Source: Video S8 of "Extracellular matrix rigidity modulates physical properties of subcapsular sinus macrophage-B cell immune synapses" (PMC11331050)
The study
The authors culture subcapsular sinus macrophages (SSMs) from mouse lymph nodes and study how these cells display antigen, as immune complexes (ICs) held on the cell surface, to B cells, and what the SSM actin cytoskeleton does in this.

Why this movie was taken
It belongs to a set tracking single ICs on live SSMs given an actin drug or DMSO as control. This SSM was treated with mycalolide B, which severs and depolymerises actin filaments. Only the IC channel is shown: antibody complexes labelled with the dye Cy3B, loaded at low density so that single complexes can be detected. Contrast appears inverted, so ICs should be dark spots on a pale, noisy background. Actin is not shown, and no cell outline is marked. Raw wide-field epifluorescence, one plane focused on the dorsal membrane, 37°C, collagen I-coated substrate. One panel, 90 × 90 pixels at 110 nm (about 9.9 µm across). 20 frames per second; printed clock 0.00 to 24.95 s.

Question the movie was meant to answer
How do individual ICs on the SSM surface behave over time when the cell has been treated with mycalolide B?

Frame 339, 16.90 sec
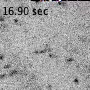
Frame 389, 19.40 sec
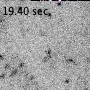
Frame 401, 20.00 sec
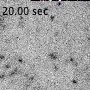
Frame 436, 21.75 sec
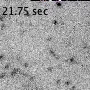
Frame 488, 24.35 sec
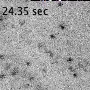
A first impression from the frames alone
A mobile IC seems corralled: it steps at a near-normal rate but stays in one small territory for about 10 s. Seen: this strong IC enters from the lower-right corner. In nearly every sheet from 14.95 to 24.95 s it then lies in a territory about 1.1 µm wide and 1.3-1.6 µm tall. Between 15.65 and 24.95 s its net shift is only about 0.6 µm if it is one complex. Its rightmost positions repeat at almost the same limit (about 14.95, 15.65, 16.35, 16.90, 18.50, 20.65 and 24.95 s), although it first came from beyond that limit. Earlier notes put its steps at about 0.12-0.2 µm²/s, which for free diffusion predicts a typical displacement of more than 2 µm over 9 s. The notes explained the shortfall as chance doubling back. Inference: it may belong to a third, corralled class, fast locally but fenced on the micron scale. Known from other work: cortical actin fences can confine receptors in this way. A fence that survives mycalolide B would point to residual cortex, a fold or local membrane shape. One track, and an excursion at about 22.2-23.1 s with uncertain identity, keep confidence moderate.

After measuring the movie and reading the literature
Lingering immune complex is probably not fenced in
One antibody complex out of ten mobile tracks on a macrophage treated with an actin-severing drug stayed within about two micrometres for seven seconds while taking fast steps, but chance wandering would often give one such case, and no fence could be demonstrated.

The deciding tests could not be run: there is no membrane or actin label in this movie and no second mycalolide B tracking movie. What follows is 1 complex among 10 mobile track segments in 1 cell.

Immune complexes sit on Fc receptors in the macrophage membrane. With actin severed, many should wander freely. The first reader saw one step fast yet stay in a small patch, and proposed a fence that survives the drug.

The dwell is seen. From 15.0 to 22.3 s the complex stepped at 0.16-0.20 µm²/s yet stayed inside 1.8 x 1.8 µm, with a flat MSD from 0.75 to 2 s. The signs of a wall are weaker. The 'repeated right-hand limit' came from sampled stills; between them the complex went about 0.5 µm farther right, and its turning points spread over 0.7 µm while the territory drifted. After frame 447 the spot dimmed, left the patch and met another complex, so the last 2.6 s, and the '0.6 µm in 9 s' argument, may not concern one complex.

Is it more than chance? In the hand-picked window some measures are unusual: P 0.015-0.03 for compactness, 0.002-0.004 for the MSD ratio, about 0.01 for a restoring tendency. Letting the window vary gives 0.03-0.08 for compactness, and choosing one of 10 segments makes that about 0.3-0.6. Run on every mobile segment, the same tests do not single it out: 2 of 10 have an MSD dip at P below 0.1, and another segment matches its compactness. A wall test with 96% power for a hard 1.1 x 1.5 µm corral, at an error close to the 0.025-0.028 µm measured on an anchored complex, was not significant (P 0.08), though it leaned towards a wall; power for a leaky fence was only 51%. The test does detect a real limit, the image edge.

The untreated and jasplakinolide movies have no comparably fast tracks (0 of 17 each). Anchored complexes exclude drift.

The paper reports residual subdiffusion after mycalolide B (alpha 0.62), compact and extended tracks, and near loss of F-actin and of actin association. The nearest outside paper opened, on MET, tabulates confined receptors after other actin drugs.

Conclusion: the dwell exists but is ordinary. Chance about 70%, soft or leaky trapping about 25%, hard fence about 3%, core identity error about 2%. A corralled class is not supported; the cause is inferred, not shown.

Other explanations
1. Soft, leaky or drifting confinement (residual cortex, spectrin, fold, shallow pit), about 25%. For: transient plateau, restoring slope before correction; a simulated leaky 1.8 µm corral matches the wall likelihood (46th percentile), with only 51% power to detect it (17% at 0.05 µm error). Against: no sharp limit, drifting centre, no significance after correction. Mechanism untested: no membrane or actin label.

2. Hard fixed corral, about 3%. Against: extent 1.8 µm, scattered turning points, wall test at 96% power for 1.1 x 1.5 µm. Caveats: power 81% for 1.8 x 1.8 µm, where the candidate is at the 16th percentile; 52% for the small corral if error were 0.05 µm, larger than the measured 0.025-0.028.

3. Identity swap producing the core dwell (frames 301-447), about 2%. Against: continuous bright track. After frame 447 a swap or merging is about even odds.

4. Stage drift, focus or display artefact, under 1%. Against: anchored ICs hold position (Rg 0.03-0.14 µm), no duplicate frames. The bottom edge does bias y.

5. Membrane curvature seen in projection: counted in rival 1, cannot be tested from one plane.

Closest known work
PMC11331050 (opened, source; nearest). Same: residual subdiffusion after mycalolide B, mixed compact and extended tracks. Differs: population alpha over 0.5 s, no micron-scale corral.

PMC5586345 (opened). MET receptor tracking in HeLa: a confined class, with its own D (0.056-0.109 µm²/s), is still tabulated after cytochalasin D or latrunculin A. Same kind: confinement surviving actin drugs. Differs: receptor, cell, drugs.

PMC5500227 (opened with no passage returned; abstract read). Actin fences transiently confine membrane proteins, with actin imaged.

PMC13056362 (abstract only). aTrack: stochastic motion and localisation error make non-Brownian tracks hard to classify, the problem here.

PMC7548125 (abstract only). CD44-spectrin picket fence in endothelium.

That pure random walks can look confined is established knowledge; a check found no open paper to cite. Left as new: nothing established; only an unproven seconds-long, micron-scale dwell of 1 IC.

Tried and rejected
Hard-wall likelihood tests with and without rotation and localisation error. Rg, MSD-ratio, restoring-slope and box-occupancy tests; power was estimated for the first three, from 7% to 51% in the 301-447 window. Selection by window and by track; a check used 11 tracks, and the count of 10 is from a check. Other spots lie in the territory in 23-35% of frames throughout; weak ones include false detections, so this does not tell whether a barrier exists. The linker joined frames 257-500 across the ambiguous 448-465 period, so that late part is not evidence. The first follower drifted to the anchored IC at frame 462 and was replaced. Detections joined before frame 257 are weak and unrelated. Further literature searches found nothing closer.

